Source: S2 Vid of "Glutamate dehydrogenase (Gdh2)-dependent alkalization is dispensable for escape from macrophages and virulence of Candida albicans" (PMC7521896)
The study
The authors examine glutamate dehydrogenase (Gdh2), which removes ammonia from glutamate when the fungus uses amino acids, and ask what part it plays in growth, in changing the pH of the surroundings and in encounters with macrophages.

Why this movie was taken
It follows the Gdh2 reporter in live fungal cells co-cultured with primary mouse bone marrow-derived macrophages, repeating an experiment done with the RAW264.7 macrophage line. The fungal strain (CFG273) carries Gdh2 fused to GFP (green). Macrophages were pre-stained with LysoTracker Red, which marks acidic compartments (red). These macrophages also have green autofluorescence of their own. Both colours are overlaid on a transmitted-light (DIC) image in a single panel. Fungal cells were added at about one per macrophage, in CO2-independent medium at 37°C. One frame every 2 min for about 4 h; printed clock in h:min:s. Scale bar 10 µm.

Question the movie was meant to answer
How does the Gdh2-GFP signal in the fungal cells behave over time, outside and inside macrophages?

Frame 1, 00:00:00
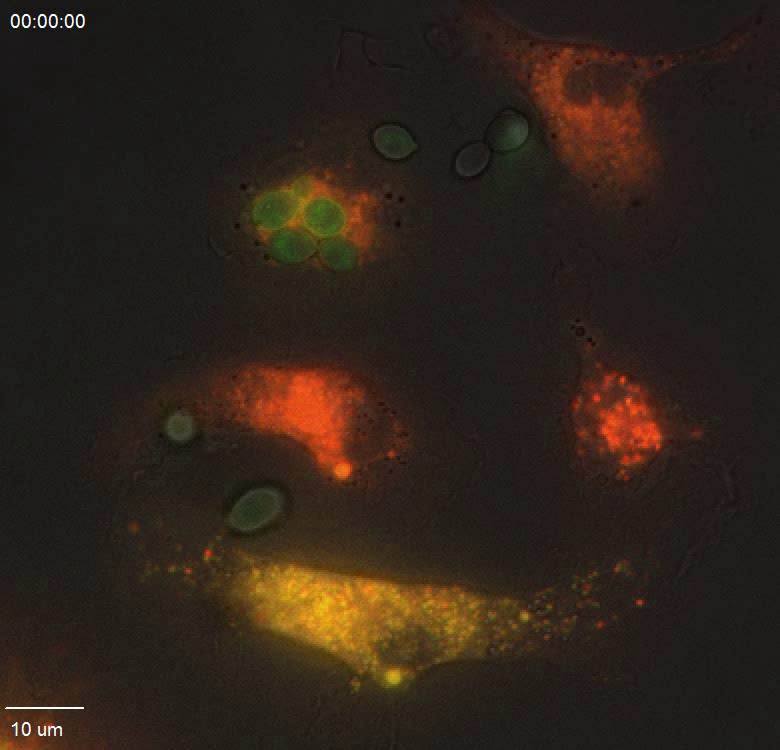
Two cell types are meeting here: yeast-form *Candida albicans* and the macrophages that try to kill it. Macrophages engulf yeast into phagosomes, which normally mature by fusing with lysosomes, becoming acidic and poor in glucose. From other work, *C. albicans* can live there on amino acids: they are broken down to glutamate, and Gdh2, a mitochondrial enzyme, releases ammonia and returns the carbon skeleton to the TCA cycle as α-ketoglutarate. Glucose represses Gdh2, so Gdh2-GFP should report a switch to amino acid use.

Uptake has already begun as the clock starts. One macrophage appears to hold a cluster of four yeast, with LysoTracker-labelled material packed between and beside them, so acidic compartments lie close to the cargo. These yeast are greener than those apparently outside, which show only a faint signal, suggesting Gdh2 is already higher inside, although macrophage autofluorescence may add to it. The outside yeast are oval, one with a small bud, and none has formed a hypha. The other macrophages hold LysoTracker in dense masses or separate vesicles, while one elongated cell is strong in both channels; its granular green is probably autofluorescence, since no yeast is evident within it. The test is whether Gdh2-GFP rises further in engulfed yeast while outside cells stay dim.

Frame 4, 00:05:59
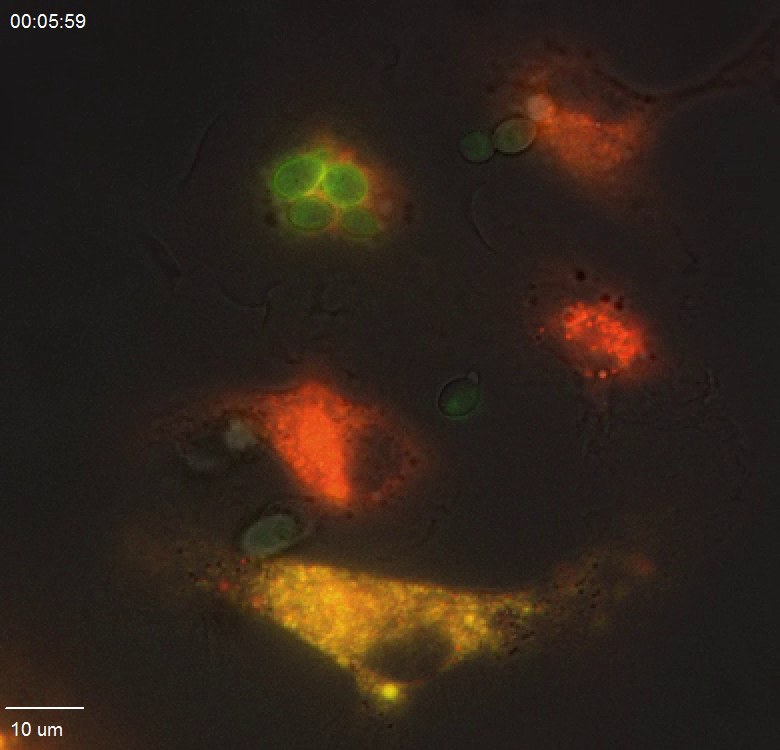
Two of the engulfed yeast flare suddenly instead of climbing steadily: their signal is level for four minutes, then jumps by about a third within two minutes, while the other two change much less and the yeast outside stay dim. New Gdh2 could not accumulate that fast. LysoTracker in the same macrophage hardly changes, so a focus shift alone is a poor explanation. The bright rims may be mitochondria lying beneath the cell surface, autofluorescent macrophage material wrapped tightly around the yeast, or a change in how brightly existing GFP shines. Neighbours in one macrophage need not respond equally if they differ in time since uptake or phagosome maturity.

The macrophages are meanwhile contacting more prey. Three yeast now lie against or beside the uppermost cell, and others press against the two lower ones, but none is clearly enclosed. The budded yeast travels over 30 µm, past the loaded macrophage, then slows. *C. albicans* yeast cannot swim, so drift or traction by a thin macrophage lamella probably moves it; its bud is now distinct, though rotation may have exposed it. The macrophage with separate LysoTracker vesicles changes shape and crawls about 10 µm, carrying its acidic compartments along.

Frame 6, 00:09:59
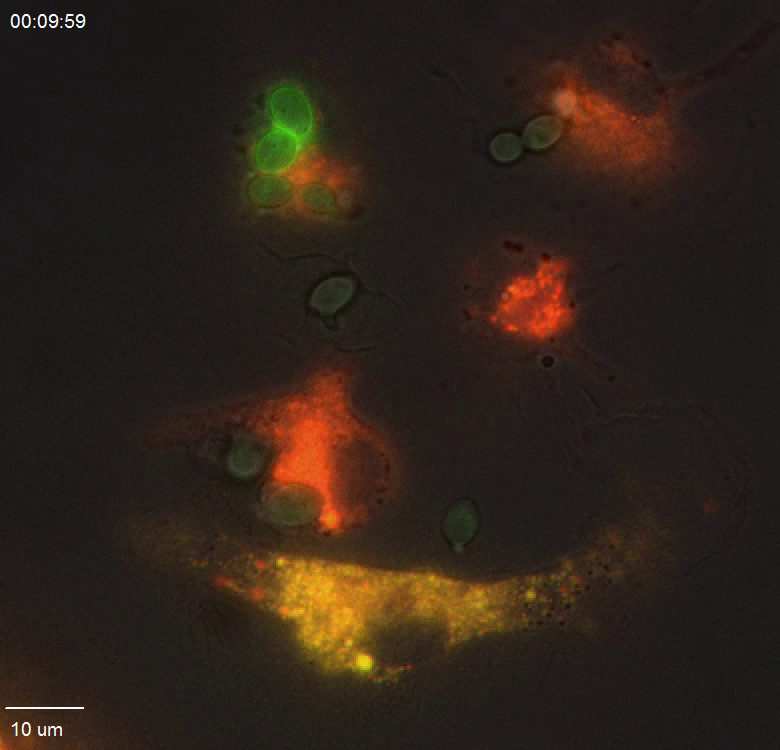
The loaded macrophage is rearranging its cargo: the two brighter yeast shift away from the LysoTracker-labelled material into a line, while the dimmer pair stays beside it. They may occupy separate phagosomes, or the macrophage's cytoskeleton may be repositioning them. Signal in the bright pair falls and rebounds within four minutes, too fast for loss and resynthesis of Gdh2. Summed over the whole macrophage, haze included, it drops by about 40% and then nearly doubles, while LysoTracker changes by less than 15%. Defocus would spread light without removing it and should affect both labels, so the fluorescence itself is probably flickering, through local chemistry or a short-lived host signal around these two yeast.

The dense-LysoTracker macrophage is probably taking up prey. One yeast moves about 5 µm until it abuts or overlaps the acidic mass, which bends around it, yet it remains dim, as expected if induction lags uptake. The two yeast at the uppermost macrophage move along with it, indicating adhesion. A second budded yeast now lies below the loaded macrophage, near thin membrane edges that may be exploring it, while another drifts toward the elongated cell. All unengulfed yeast stay dim.

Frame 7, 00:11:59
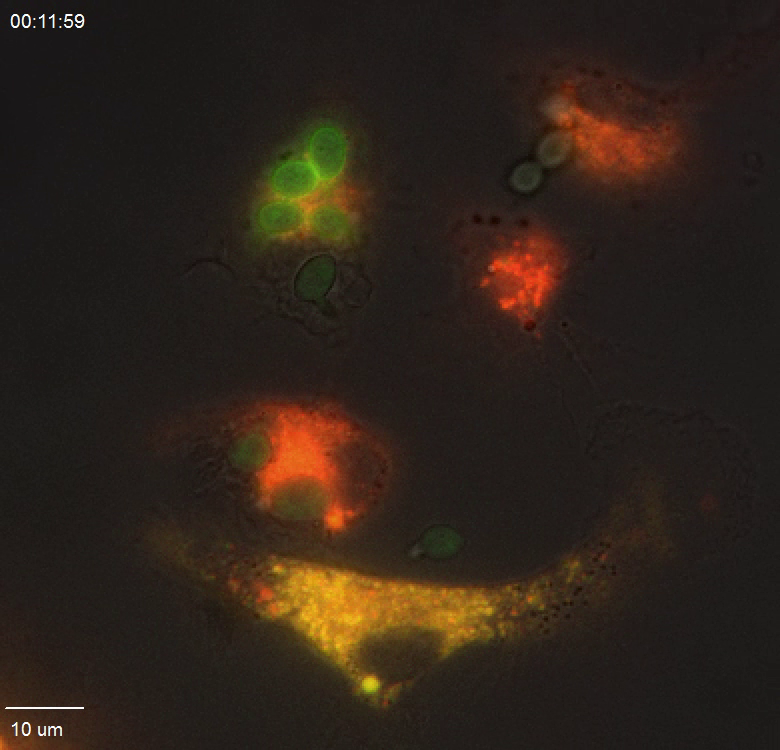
The loaded macrophage appears to be going after more prey. Thin, ruffled membrane now lies around the budded yeast below it, and the gap between this yeast and the engulfed cells shrinks from about 12 to 7 µm as they approach each other. Actin-driven ruffles probably pull the yeast in while the macrophage crawls toward it, but no closed phagosome is visible.

Inside, the four yeast move together by several micrometres. The dimmer pair brightens by a third to a half in these two minutes while the brighter pair roughly holds, so the flare now involves all four. New Gdh2 synthesis is unlikely to act so fast; focus may contribute, but the whole macrophage's signal also rises.

The dense-LysoTracker macrophage draws in its pointed extension and rounds up against its two yeast; acidic material now borders much of the lower one, strengthening the case for uptake. Both remain much dimmer than the established cargo. The pair at the uppermost macrophage swings around its attachment point, still tethered, and the yeast near the elongated cell turns without being captured.

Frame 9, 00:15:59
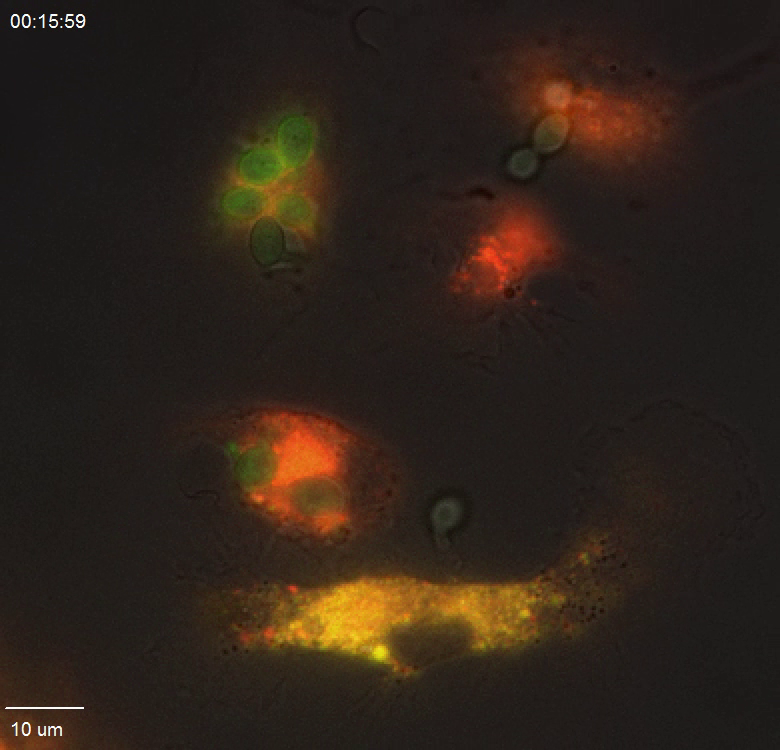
The loaded macrophage has now drawn in its fifth yeast. The budded cell reaches the dimmer engulfed pair within two minutes, then travels about 5 µm with the whole group, so it is mechanically tied to this macrophage. The ruffles around it have largely gone, as when a phagocytic cup closes, though contact outside a tight membrane would look similar. It remains far dimmer than its four neighbours, so contact alone does not produce the signal; if it is inside, it is a newly started clock for Gdh2 induction. The flare in the four older yeast is fading: the macrophage's total signal falls by nearly a fifth in four minutes, most in the brighter pair.

The dense-LysoTracker macrophage now has acidic vesicles around more of both yeast, making internalisation likely. The left yeast looks slightly brighter, but the small bright granules beside it could be macrophage autofluorescence.

The vesicle-rich macrophage elongates, then spreads a radially ridged lamella, probably actin-driven searching. The yeast near the elongated cell turns again and remains free and dim.

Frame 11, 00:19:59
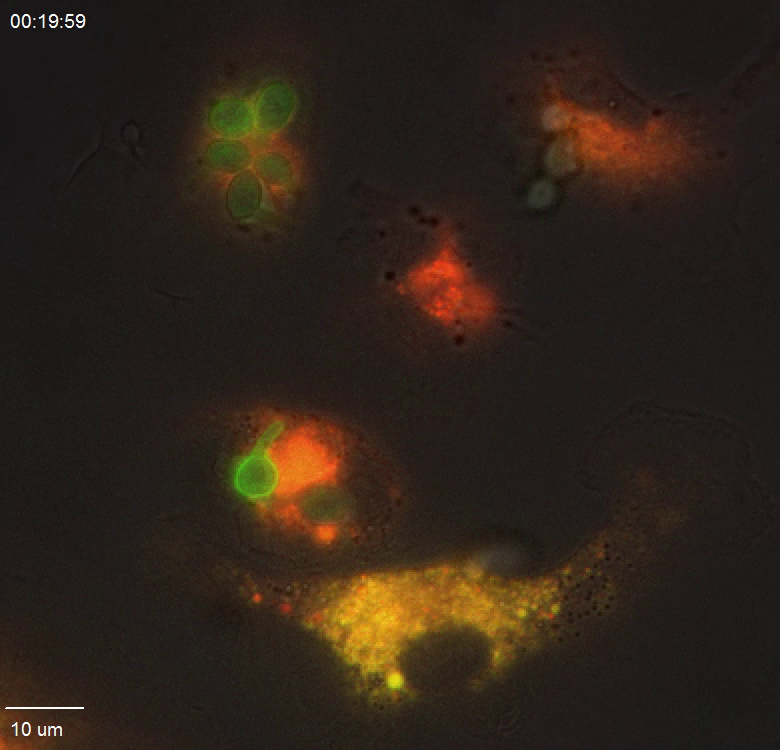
The left yeast in the dense-LysoTracker macrophage is now clearly filamenting and flares brightly soon after its probable uptake: signal rises by the first two minutes and the yeast's signal nearly doubles in four, forming a smooth luminous rim around the body and a germ tube about 5 µm long. *C. albicans* filaments typically extend only a few tenths of a micrometre per minute, so the tube probably existed already and has turned or come into focus. The flare itself is not just focus, because the signal summed over yeast and haze also climbs by two thirds while LysoTracker holds. A newly engulfed yeast in the companion RAW264.7 movie flares in the same way. An even outline is unlike mitochondria, so existing GFP brightening or host material wrapped round the wall are both possible. Its companion stays dim in the same macrophage, so being in the same host cell does not synchronise the signal. The granules noted beside it at 00:15:59 may have belonged to this yeast.

The fifth yeast again travels with the loaded macrophage's cargo and looks brighter, consistent with uptake and early induction, though host haze may contribute; its four neighbours continue to fade.

The yeast near the elongated cell moves about 8 µm to its edge and blurs, perhaps riding onto its surface. The trio at the uppermost macrophage remains attached and dim.

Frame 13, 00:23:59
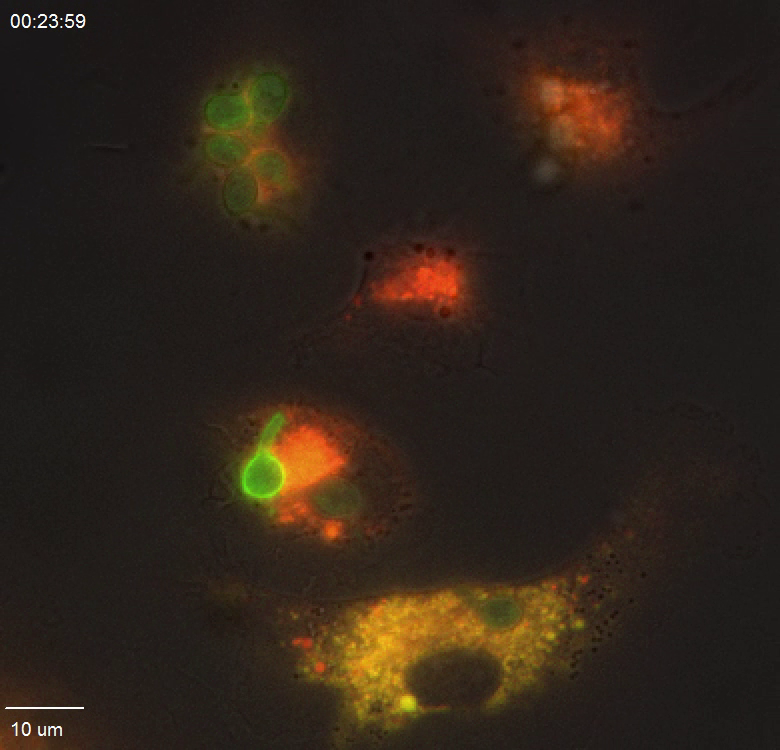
The elongated macrophage has probably engulfed its yeast. The yeast comes into focus inside the cell margin within two minutes, while the macrophage edge peaks around a short projection from it, either a bud or an early germ tube. Two minutes later the yeast lies several micrometres deeper, surrounded by granular cytoplasm, and the edge has smoothed, as expected when an actin-driven cup closes and the new phagosome moves inward. It looks slightly greener, but this host's strong autofluorescence makes that poor evidence for Gdh2. No distinct LysoTracker rim surrounds it, so acidification is not yet evident.

The filamenting yeast keeps its strong Gdh2-GFP signal, with a brighter rim, while its tube barely lengthens, supporting my view that the tube was already there. Its companion remains dim.

The uppermost macrophage contracts toward its trio, and LysoTracker-labelled material now overlaps two of them, suggesting that uptake is starting, though they could lie above or below it. The five-yeast cargo shows no sustained change in signal.

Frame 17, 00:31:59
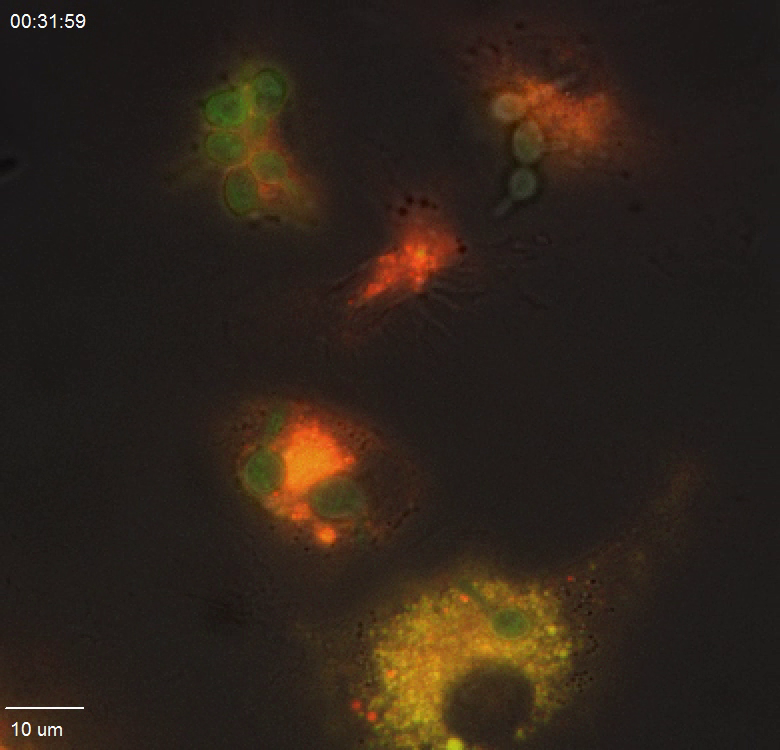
Hyphal growth is starting in several yeast, with no matching rise in Gdh2-GFP. At the uppermost macrophage, the lowest yeast of the trio has a short germ tube pointing away from the host, and the middle one has a stub pointing into it. The macrophage's LysoTracker-labelled material has pulled off the lower two, so the uptake I suggested has not progressed and filamentation here does not require engulfment; 37°C is a known trigger. The yeast in the elongated macrophage has a germ tube of about 5 µm, making its earlier projection a germ tube rather than a bud. The dim companion in the dense-LysoTracker macrophage shows a faint projection, possibly another.

The filamenting yeast's flare collapses: about 30% of the summed signal goes within two minutes and by the end it is back where it was at 00:15:59, while its companion holds steady. Mitochondrial Gdh2 is unlikely to vanish so fast, so the flare is better read as a passing change in fluorescence around or within the yeast than as enzyme made and destroyed.

The elongated macrophage draws in its rear and rounds up around its cargo. In the loaded macrophage the fifth yeast is now about twice as bright as before contact, a gradual gain that fits Gdh2 induction, though host haze supplies part of it.

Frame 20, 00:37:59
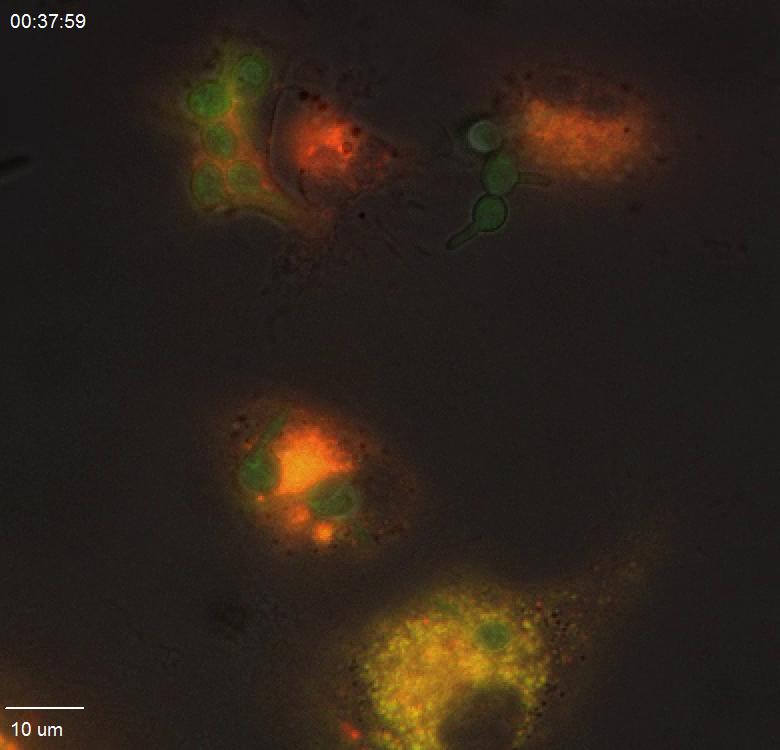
Hyphal growth continues in yeast that the uppermost macrophage has failed to engulf. The lowest of the trio extends its germ tube from about 3 to 5 µm in six minutes, a plausible rate of polarised growth, although tilt may add to it. The middle yeast also carries a tube of about 4 µm, pointing toward the macrophage. By the end, the host's LysoTracker-labelled region has drawn clear of all three. The lower two look greener in the last two minutes, but their outlines sharpen at once, so focus is a likelier cause than Gdh2 synthesis.

The vesicle-rich macrophage crawls about 18 µm toward the loaded macrophage, then spreads a curved lamella beside it, perhaps attracted by signals from that cell or its yeast. The ridges I called searching lamella now mostly trail behind it, so many were probably retraction fibres.

The five-yeast cargo rearranges without a sustained Gdh2-GFP rise, and the filamenting yeast in the dense-LysoTracker macrophage keeps its tube.

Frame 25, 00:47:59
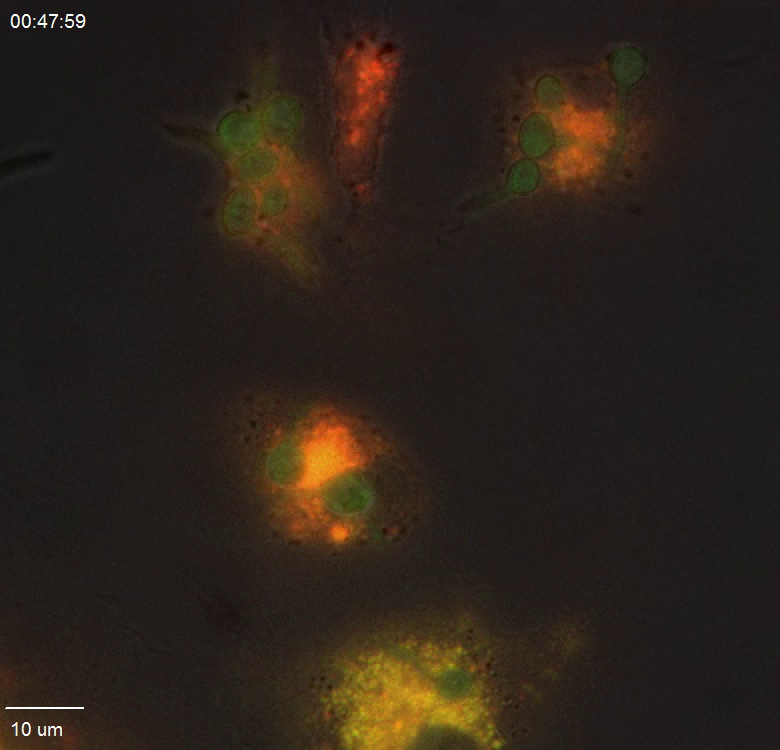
The uppermost macrophage, which I said had failed to engulf its trio, is probably now taking some of it up. LysoTracker-labelled material moves back against the yeast, and granular cytoplasm comes to surround the upper two. The lowest stays at the margin, its germ tube reaching about 7 µm outward, roughly 0.2 µm per minute. A fourth yeast with a tube of about 10 µm is distinct on the opposite side by 00:43:59. That tube is too long to have grown within this interval, so this cell drifted in, was dragged in or came into focus. Its tube crosses the host; whether it is enclosed is unclear.

These marginal yeast are now nearly as green as the five-yeast cargo, so the signal contrast I used to separate inside from outside has narrowed; Gdh2 induction need not depend on engulfment, though focus and host fluorescence limit this comparison.

The vesicle-rich macrophage draws away from its loaded neighbour and narrows, without visibly taking any yeast. The loaded macrophage extends thin processes while keeping its cargo.

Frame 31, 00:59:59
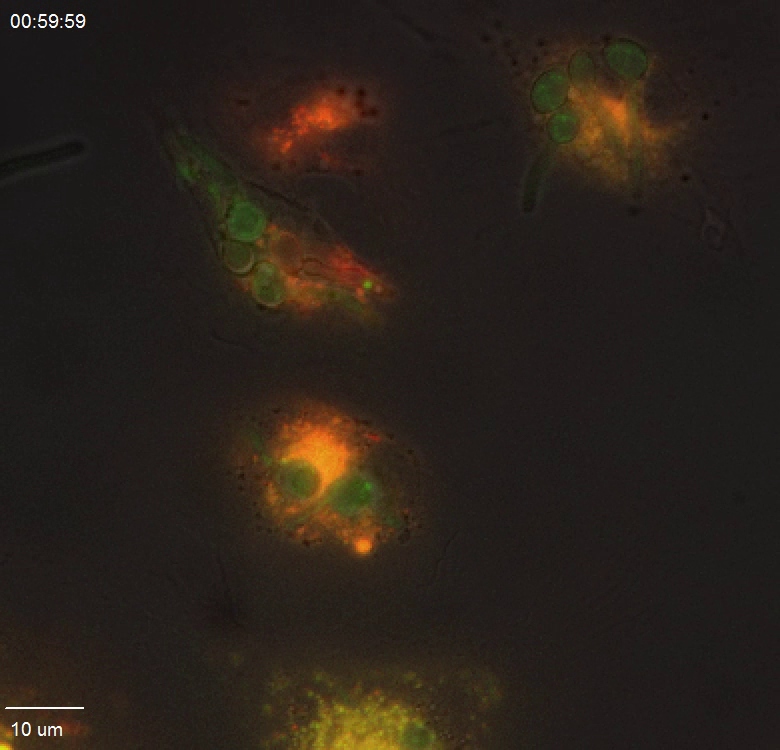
Hyphal growth now dominates, inside and outside macrophages. A free hypha entering from the left edge advances steadily by about 4 µm in 12 minutes, roughly 0.3 µm per minute, as expected for polarised tip growth. It stays almost without Gdh2-GFP, so filamentation need not bring strong Gdh2 expression, though only its tip region is visible. At the uppermost macrophage, the fourth yeast's tube reaches about 15 µm across the host, and the trio's outward tube swings and probably lengthens.

The clearest candidate for induction after uptake is the dense-LysoTracker macrophage's once dim companion yeast. It has brightened gradually to about 1.7 times its level at 00:31:59, with internal patches suited to mitochondria, while the host around it gained less. So slow a gain fits Gdh2 synthesis, although sharper focus may help.

The vesicle-rich macrophage presses against its loaded neighbour, bends, then pulls away without visible cargo. As they separate, the loaded cell stretches and its yeast realign. Rod-like filaments now project from its cargo, so the "thin processes" I assigned to the macrophage were probably germ tubes, at least partly. A compact spot appears within two minutes near its LysoTracker-labelled end, too abruptly for enzyme synthesis alone; it may be an autofluorescent granule or clustered mitochondria. The loaded cell's yeast show no consistent Gdh2-GFP rise.

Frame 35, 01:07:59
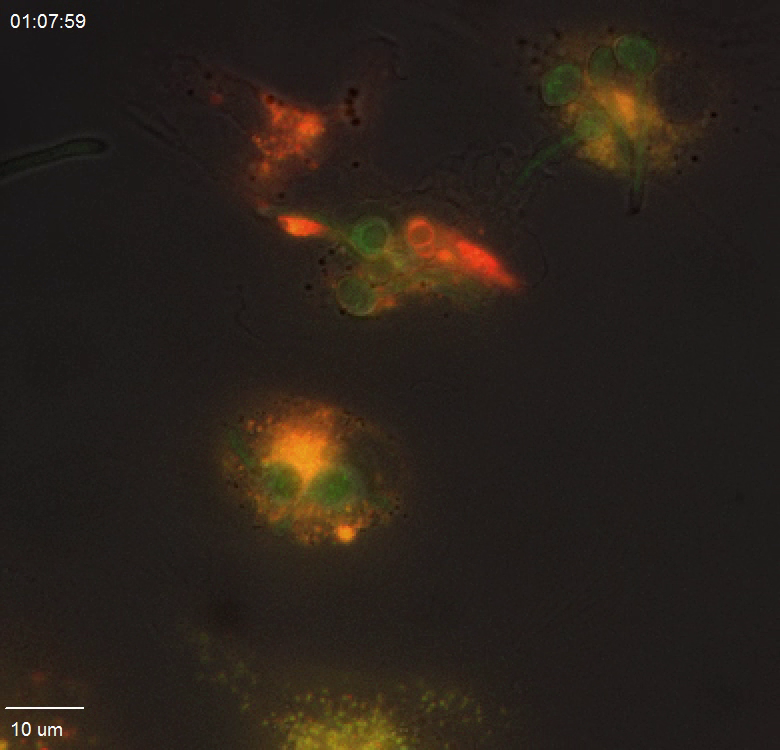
The loaded macrophage is probably delivering acid to one of its phagosomes. Within two minutes, LysoTracker closes into a ring around a body with the same refractile outline as the neighbouring yeast, next to a tapering, strongly acidic compartment, and the ring persists to the end. This fits a yeast in a tight phagosome fused with lysosomes. Its contents show no Gdh2-GFP gain, while the most strongly labelled yeast lies outside the ring, so acidification and Gdh2 signal do not rise together here.

The same cell crawls about 10–15 µm away from the vesicle-rich macrophage, spreading ruffles toward the uppermost one and drawing in its tail. A second acidic body appears in that tail by 01:05:59, where the vesicle-rich cell touches it; lysosomes may have gathered or come into focus, and transfer between cells is unproven.

The free hypha grows about 3 µm, still faint, and the trio's outward tube lengthens. The dense-LysoTracker macrophage's two yeast stay steady. The compact spot noted at 00:59:59 vanished within two minutes, so it was not a lasting Gdh2 change.

